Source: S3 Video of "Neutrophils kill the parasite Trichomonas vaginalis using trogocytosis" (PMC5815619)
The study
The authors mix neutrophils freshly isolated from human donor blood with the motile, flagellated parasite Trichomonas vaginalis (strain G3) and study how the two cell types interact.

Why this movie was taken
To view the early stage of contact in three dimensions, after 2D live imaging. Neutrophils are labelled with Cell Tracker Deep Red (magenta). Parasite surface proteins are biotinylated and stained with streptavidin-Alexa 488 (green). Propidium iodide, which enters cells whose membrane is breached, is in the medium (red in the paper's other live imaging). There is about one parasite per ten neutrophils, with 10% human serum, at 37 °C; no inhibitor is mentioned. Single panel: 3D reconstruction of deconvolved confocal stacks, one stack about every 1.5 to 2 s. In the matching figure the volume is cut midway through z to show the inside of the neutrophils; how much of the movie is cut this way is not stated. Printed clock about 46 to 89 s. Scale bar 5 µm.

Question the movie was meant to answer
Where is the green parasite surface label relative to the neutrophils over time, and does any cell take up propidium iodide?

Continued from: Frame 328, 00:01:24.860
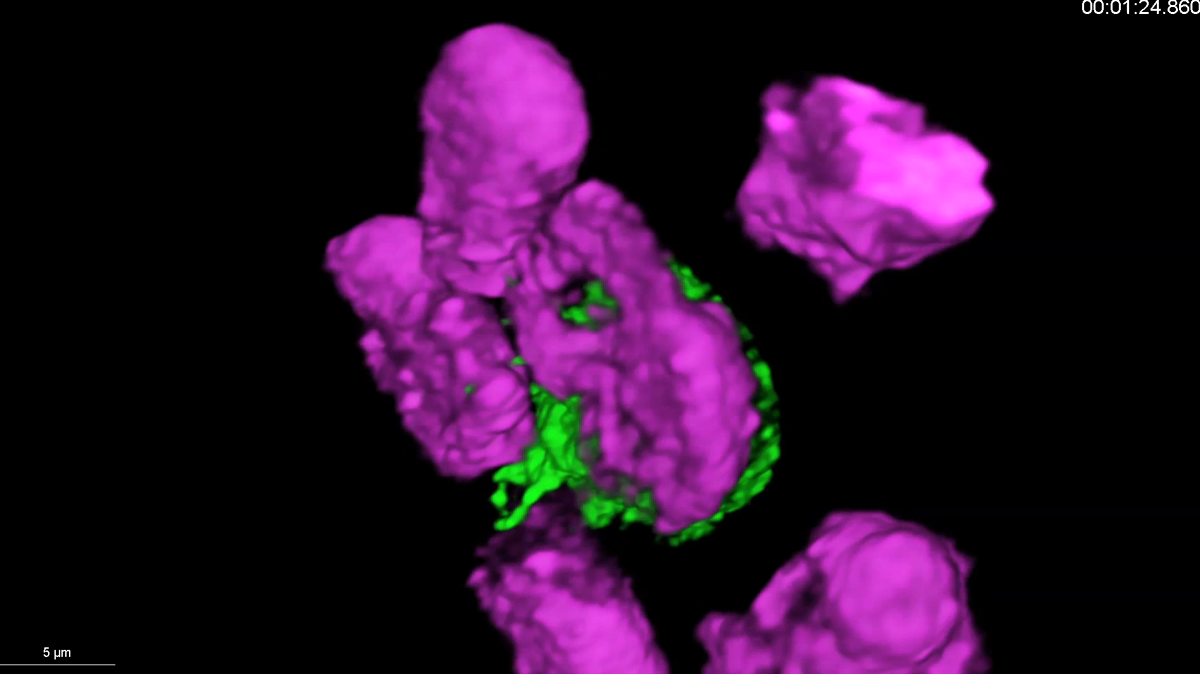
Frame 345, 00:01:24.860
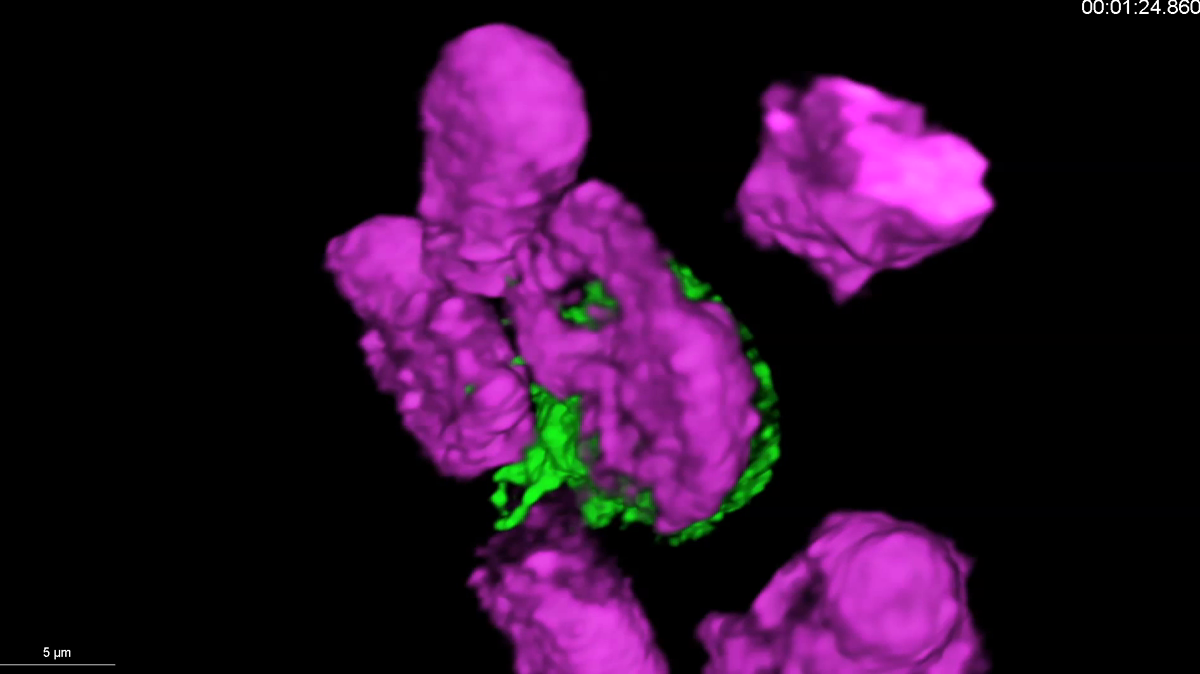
The cells show no new behaviour, because the printed clock stays at 1:24.860 and this is the same time point held on screen. The unchanged contacts do not show that biting has paused.

The held view sharpens two readings. Neutrophil material surrounds the far-flank cell's labelled dot on every visible side, more than 2 µm from the parasite band, which is compatible with a severed piece. Yet neutrophil surfaces look nearly opaque here, and the cell's smooth lobe lies right across the path to the parasite, so a buried tether would be invisible. The same opacity means fully enclosed cargo should be hidden unless the volume is cut through it. The dot may therefore be a piece not quite covered, and its fading may reflect closure over it rather than loss of label.

Between the far-flank and cupping cells, tiny labelled specks lie in a row from the parasite band toward the columnar cell's tip. They probably mark a thin, partly hidden strand of parasite surface, further weakening the case for a second bite there. No propidium iodide is evident.

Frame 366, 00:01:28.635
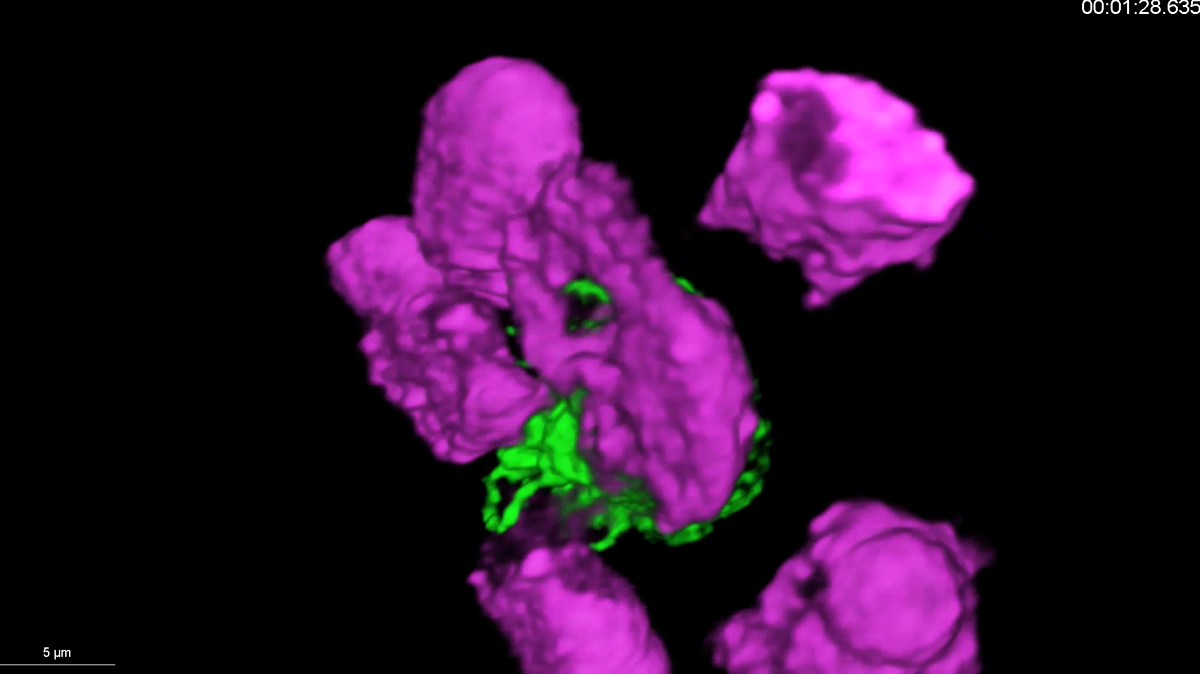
The cupping neutrophil may hold parasite surface in a pocket. Over about 4 s, the irregular label in its pit has opened into a bright arc with a fainter lower rim, making a broken ring about 2 µm across around a dark centre. Surface-only label should look like this on a small membrane-bound piece cut through its middle. However, a knob of neutrophil material sits inside the ring and the pit around it has widened, which fits label lining an open pocket at least as well, and no severing was seen.

The far-flank cell's labelled dot is no longer visible while that cell's smooth lobe presses further over the parasite band. Closure over the piece would explain this, as would loss or dimming of its label.

Label along the cupping cell's outer edge has retreated, mostly to its lower part, through further covering or parasite movement. At the lower end, the strands have thickened into loops beside a dim neutrophil front, possibly another contact. The unattached neighbour has moved to about 2 µm from the cupping cell, with pointed projections toward the cluster. No propidium iodide is evident.

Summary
Human neutrophils attack one *Trichomonas vaginalis* as a group, probably gripping serum-coated surface and pushing actin-driven fronts over it. At 46 s a columnar and a cupping neutrophil already held the roughly 10 µm parasite. From 54 to 60 s the columnar cell's lip closed over a labelled area and indented the parasite, while a third neutrophil spread along its far flank. From 63 s that far-flank cell held a bead of parasite surface on a thin neck, seen as a 2 µm stalk at 69 s. The stalk reshaped without losing its contact. At 79–81 s neutrophil material covered its neck, with label still faintly visible through it; the bead then dimmed within the neutrophil's outline and was out of view by 87 s. This is probably a bite (trogocytosis) in progress, but no cut was seen. The cupping neutrophil meanwhile spread over most of the parasite (75–89 s), and visible parasite label fell to about half its starting area. Label in its pit became a broken ring about 2 µm across by 87–89 s, perhaps a second piece or the lining of an open pocket. No whole engulfment was shown.

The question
The movie answers this partly. Parasite surface label began mostly on one body (46 s), was drawn onto the far-flank neutrophil as a bead and stalk (63–77 s), then was progressively covered by that cell (79–87 s). The ring in the cupping neutrophil may be cargo. Together these favour transfer of pieces into neutrophils, but neither is proven severed or enclosed. No propidium iodide uptake is evident in any cell. Nothing turns positive here to confirm that this reconstruction displays the dye, and 42 s is short: in the paper's longer 2D movies red dye appears at the attacked parasite only near 9 min. Published work reports that parasites survive on average 7 min of biting, dying after 3–8 bites [PMC7536067]. Absence of dye fits early contact but does not test whether biting causes death.

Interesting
1. The far-flank tether lengthened, shortened and changed tip shape (63–77 s) while its contact stayed within about 0.5 µm. Traction may come in pulses, or the parasite may swing on a fixed adhesion. I am moderately sure of the fixed contact, but not of the cause. Imaging neutrophil F-actin, with myosin II or integrin blocked, would separate these.

2. The parasite's free surface became lacy, with splayed strands and loops at its lower end by 89 s. *T. vaginalis* becomes amoeboid on host cells, so this could be active reshaping; stretched membrane, flagella or sparse label could look similar. My confidence is low. Adding a cytosolic dye and a live tubulin marker would test it.

3. Two neutrophils came close without joining. One seemed to touch the cupping cell (63–67 s) and then parted by about 3 µm; another backed off to 4–5 µm, then returned to about 2 µm with projections toward the cluster by 89 s. Attack may require contact with the parasite itself, or the second cell may have been about to join. These gaps are seen in projection, so depth could alter them, and the reason is a guess. Longer imaging with LTB4 receptor blockade, and counts of neutrophils per parasite, would test recruitment.

